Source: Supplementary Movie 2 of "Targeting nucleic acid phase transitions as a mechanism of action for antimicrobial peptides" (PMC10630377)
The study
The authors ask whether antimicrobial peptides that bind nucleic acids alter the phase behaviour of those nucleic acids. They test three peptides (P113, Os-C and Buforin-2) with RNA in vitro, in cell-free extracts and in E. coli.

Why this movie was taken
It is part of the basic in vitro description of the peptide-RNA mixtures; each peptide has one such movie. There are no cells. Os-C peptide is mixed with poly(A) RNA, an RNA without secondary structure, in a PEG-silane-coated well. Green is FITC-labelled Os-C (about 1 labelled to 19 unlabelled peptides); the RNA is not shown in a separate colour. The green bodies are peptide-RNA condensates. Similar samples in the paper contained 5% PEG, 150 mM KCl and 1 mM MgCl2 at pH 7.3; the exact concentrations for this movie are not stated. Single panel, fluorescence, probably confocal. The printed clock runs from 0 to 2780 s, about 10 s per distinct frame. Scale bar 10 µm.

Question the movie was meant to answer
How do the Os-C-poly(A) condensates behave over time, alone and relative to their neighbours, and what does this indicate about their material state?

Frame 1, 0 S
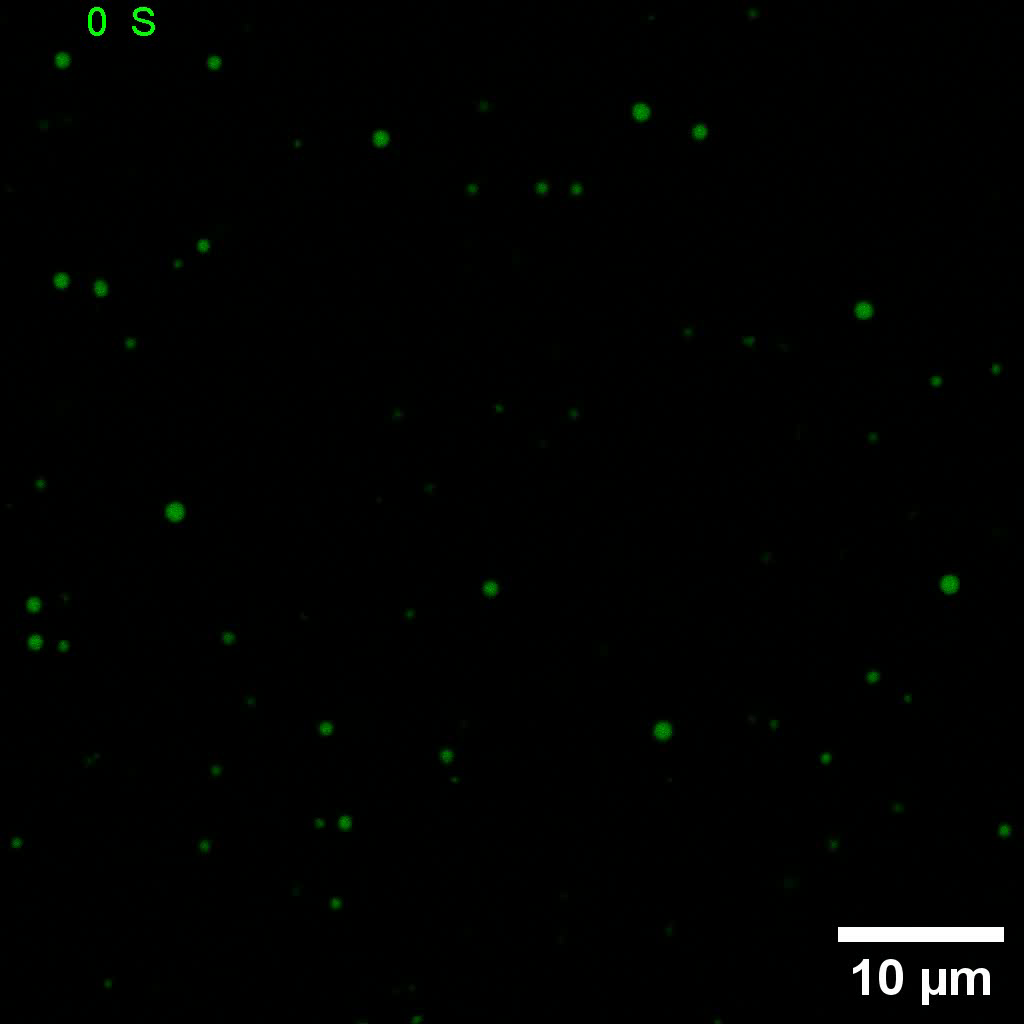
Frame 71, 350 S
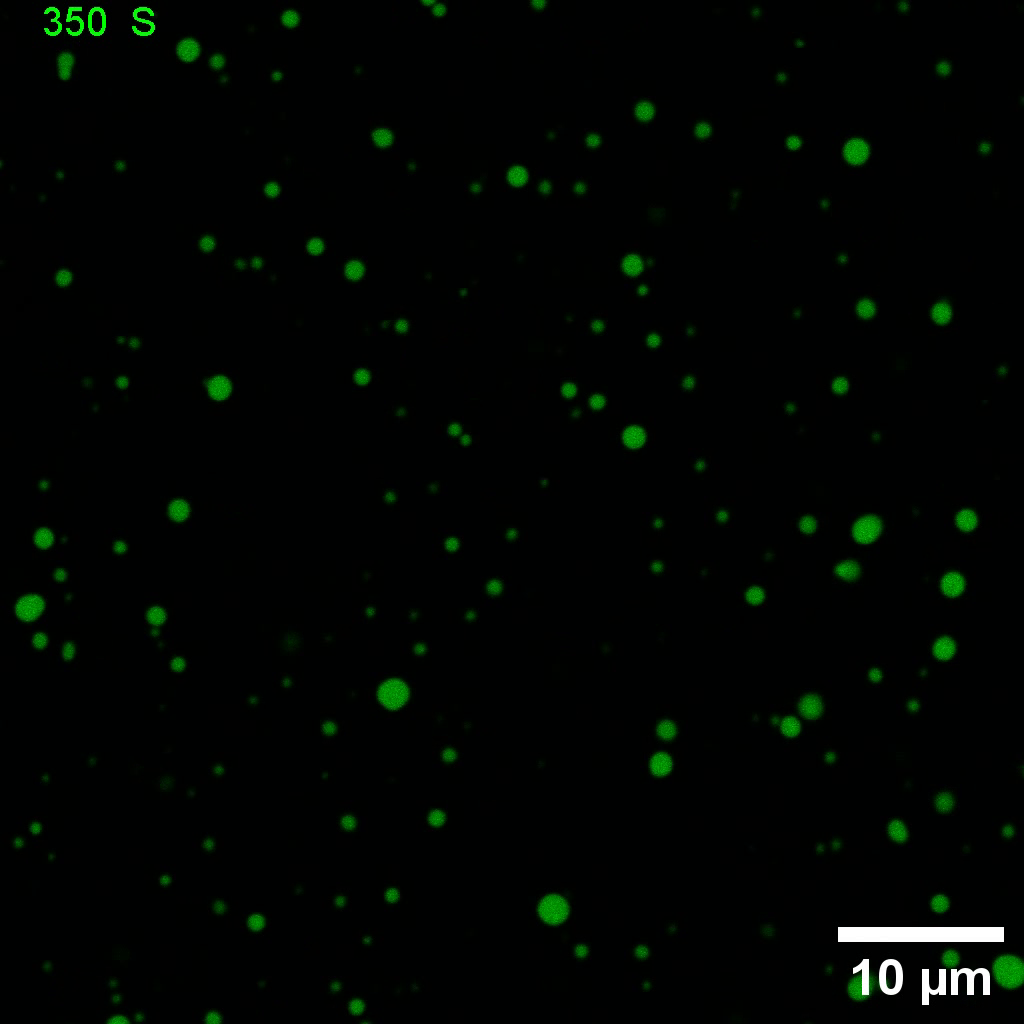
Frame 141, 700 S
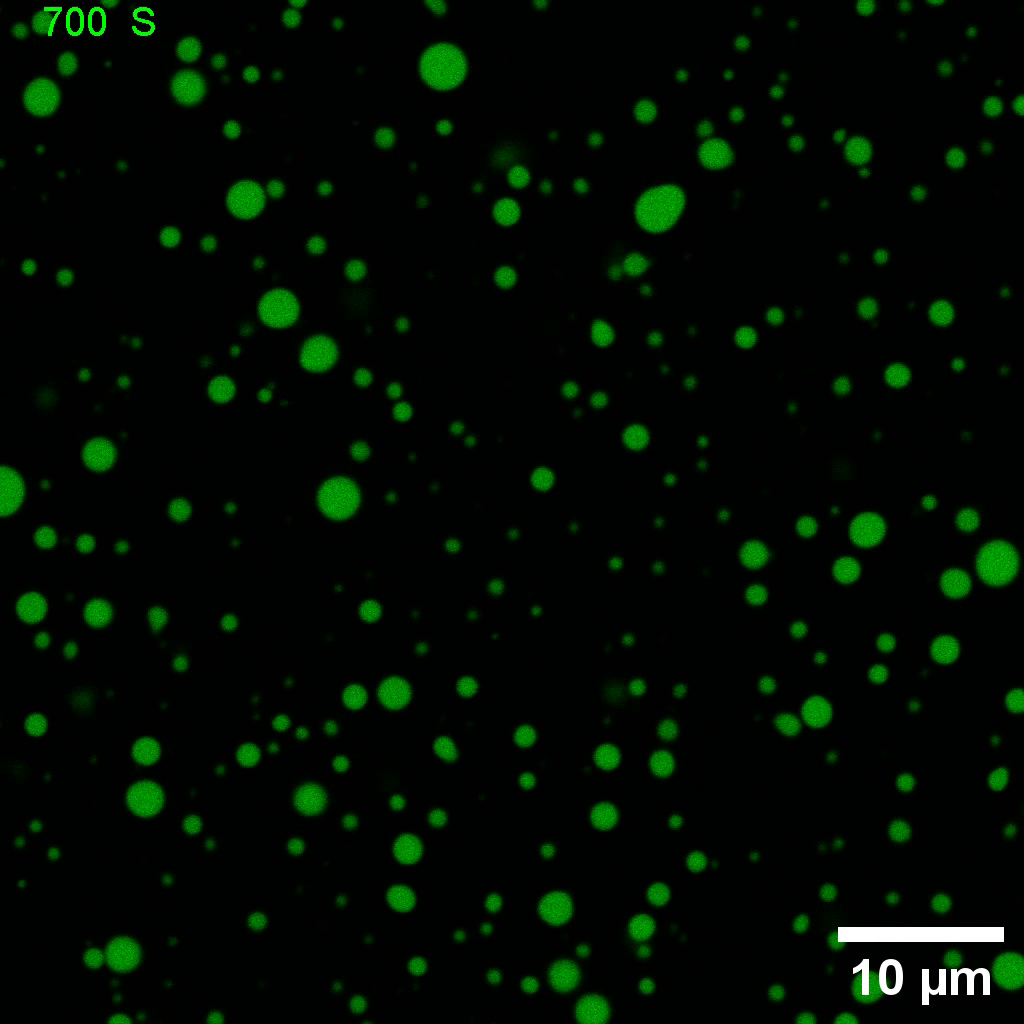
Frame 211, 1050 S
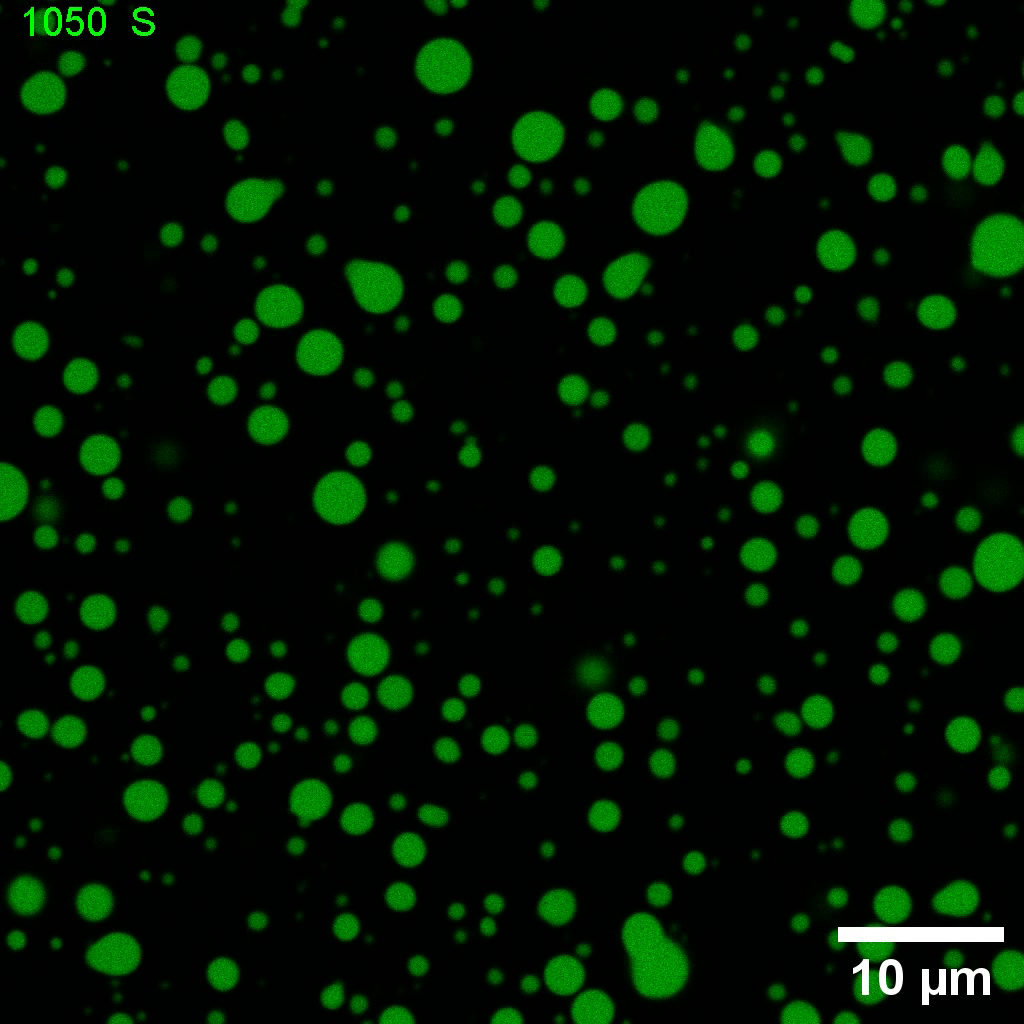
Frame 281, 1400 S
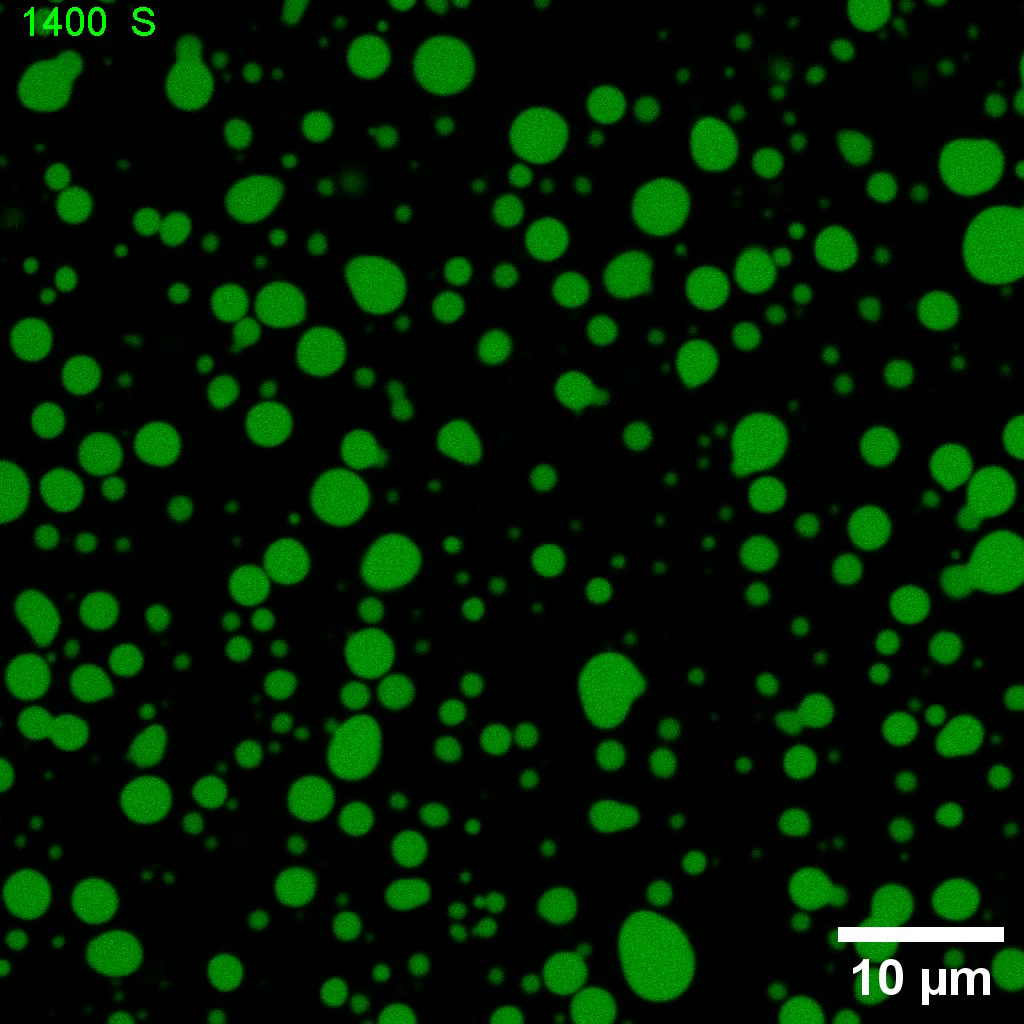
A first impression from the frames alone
Long-resident condensates look dimmer than similar-sized newcomers and remain as dim stalks or bridges after joining. One condensate of about 1.2 µm, in place from 0 s, keeps nearly the same size for over 2000 s, yet looks dimmer than a similar-sized neighbour that settled at about 75-155 s. Bodies landing late also tend to look brighter than old residents. At 2540-2780 s the old body becomes a dim link between a brighter newcomer and a brighter teardrop, and the column's bridging condensate also stays dim after joining. If this is bleaching of residents kept in the imaged plane, the brightness difference is an accidental tracer: peptide in a small old body would be exchanging slowly with the solution and with its new partners. That bears on internal mobility, which shape alone cannot give. The simpler reading is that small, flattened or receding bodies fill less of the optical section.

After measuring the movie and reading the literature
Older small droplets look dim, probably imaging geometry
In one movie, small peptide-RNA droplets that have sat on the glass longest look dimmer than new arrivals of the same width; this fits their height in a thin, drifting focal slice better than bleached peptide that fails to exchange, but without depth images the cause is untested.

Peptide-RNA condensates settle onto coated glass, are imaged in one plane and merge slowly. The first reader saw that a small body present from the start looked dimmer than a similar later neighbour, stayed dim as a stalk, and might be a bleached tracer of slow peptide exchange.

The deciding tests, z-stacks and whole-body bleaching, are not in this file. What follows on cause is inference.

The dimness is real in this movie. Below 1.5 µm, older bodies are dimmer at matched diameter in 32 of 33 frame-by-size tests. The named body falls from 128 to 99, against 137-148 in its neighbour, and later recovers to 112.

The tracer reading is not supported, though not excluded. Dimming over 1000 s is 16-22% in 101 bodies below 1.2 µm and 2-4% in the 8 bodies above 1.5 µm that could be followed. Uniform bleaching should not spare large bodies. The focal plane drifts: small and large bodies change brightness in opposite directions in 13 of 18 windows, which lamp or label changes cannot do. Old bodies respond more than young ones in 12 of 12 tests when small bodies brighten and in 5 of 6 when they dim, but only 3 of those 6 are significant, and young bodies still dimming could explain part of the 12. This suggests that residents lie lower in the slice.

Several results go the other way. Small residents that widened more dimmed less (+0.35), so spreading is not shown. Large old bodies are slightly dimmer too. The dimming levels off, as bleaching balanced by exchange would. All sizes fell together before f181. Bridges were as bright as free bodies of equal width at f555 but dimmer at f382.

The single stalk is ambiguous. Its core stays at 95-98 while its upper end brightens, the newcomer dims and the neck fills. With the paper's 5 s Os-C half-time, a simple estimate predicts near-even label within about two minutes, if the neck is continuous and mobility is not tenfold lower.

The effect was not reproduced in the P113 movie, where large old bodies are brighter, or the Buforin-2 movie, 1 of 14 tests.

The paper does not discuss brightness against age. Spreading on PEG-type coatings and confocal distortion of small sessile droplets are in print. I put imaging geometry at about 75%. For this movie, the caution is that plane brightness of bodies below about 2 µm should not be read as peptide concentration or exchange without depth images.

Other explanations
Bleached residents with slow exchange (about 15% as the main cause). For: an age effect at matched diameter, also in large bodies; levelling-off; stalk core dim while a bright newcomer touches it; large-body brightness falls 150>131-137 over the movie (confounded with focus). Against: weak dimming of the 8 large bodies; the named body and others re-brighten at field-wide focal shifts; Os-C FRAP half-time 5 s, from which a 1.6 µm stalk bright at one end should average 0.95 of bright after 125 s. That estimate is 1D, assumes a continuous neck, and gives only 0.76 if mobility is tenfold lower. The upper end of the old body does brighten while the newcomer dims, so some label sharing is possible. FRAP tests mobility inside a body, not exchange with solution.
Focal drift alone (about 4%). For: field-wide steps. Against: old and young at one diameter and frame share a focal plane yet differ; landing brightness falls only 128>122 (D 0.8-1.0).
Shrinkage by ripening (about 4%). For: bodies of 0.55-0.70 µm lose 15% of summed intensity. Against: summed intensity is 0.97-1.19 in the 62 bodies of 0.7-1.2 µm.
Real composition change with age (about 2%): not tested.

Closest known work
Nearest, PMC11145189 (opened, passages): mPEG/BSA-passivated glass is often insufficient to prevent condensate spreading. Same: condensates adhering to PEG-type coatings. Differs: other condensates and coating, no brightness against residence time.
PMC11919390 (opened, passages): confocal images of sessile condensates are distorted as they shrink towards the point spread function; 63x/1.40 oil objective too. Same: size-dependent imaging bias of drops on glass. Differs: z-stacks and contact angles, not one plane over time.
PMC11424094 (opened, passages): whole-droplet exchange can be far slower than internal mixing (LAF-1, about 4570 s versus about 64 s expected). Same: a route by which a bleached body could stay dim. Differs: no such measurement for Os-C.
PMC8580480 (abstract only): quantitative FRAP theory.
Left as new: only the size-matched age effect on plane brightness in this one movie, probably an imaging effect.

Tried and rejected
Size alone: rejected, an age effect remains at matched diameter. Illumination or gain alone: rejected, sizes move in opposite directions in 13 of 18 windows. Spreading as the demonstrated cause: withdrawn, because bodies that widened more dimmed less. A persistently dim column bridge: rejected, it brightens relative to its neighbours. A first comparison across movies gave no output and was repeated per movie.

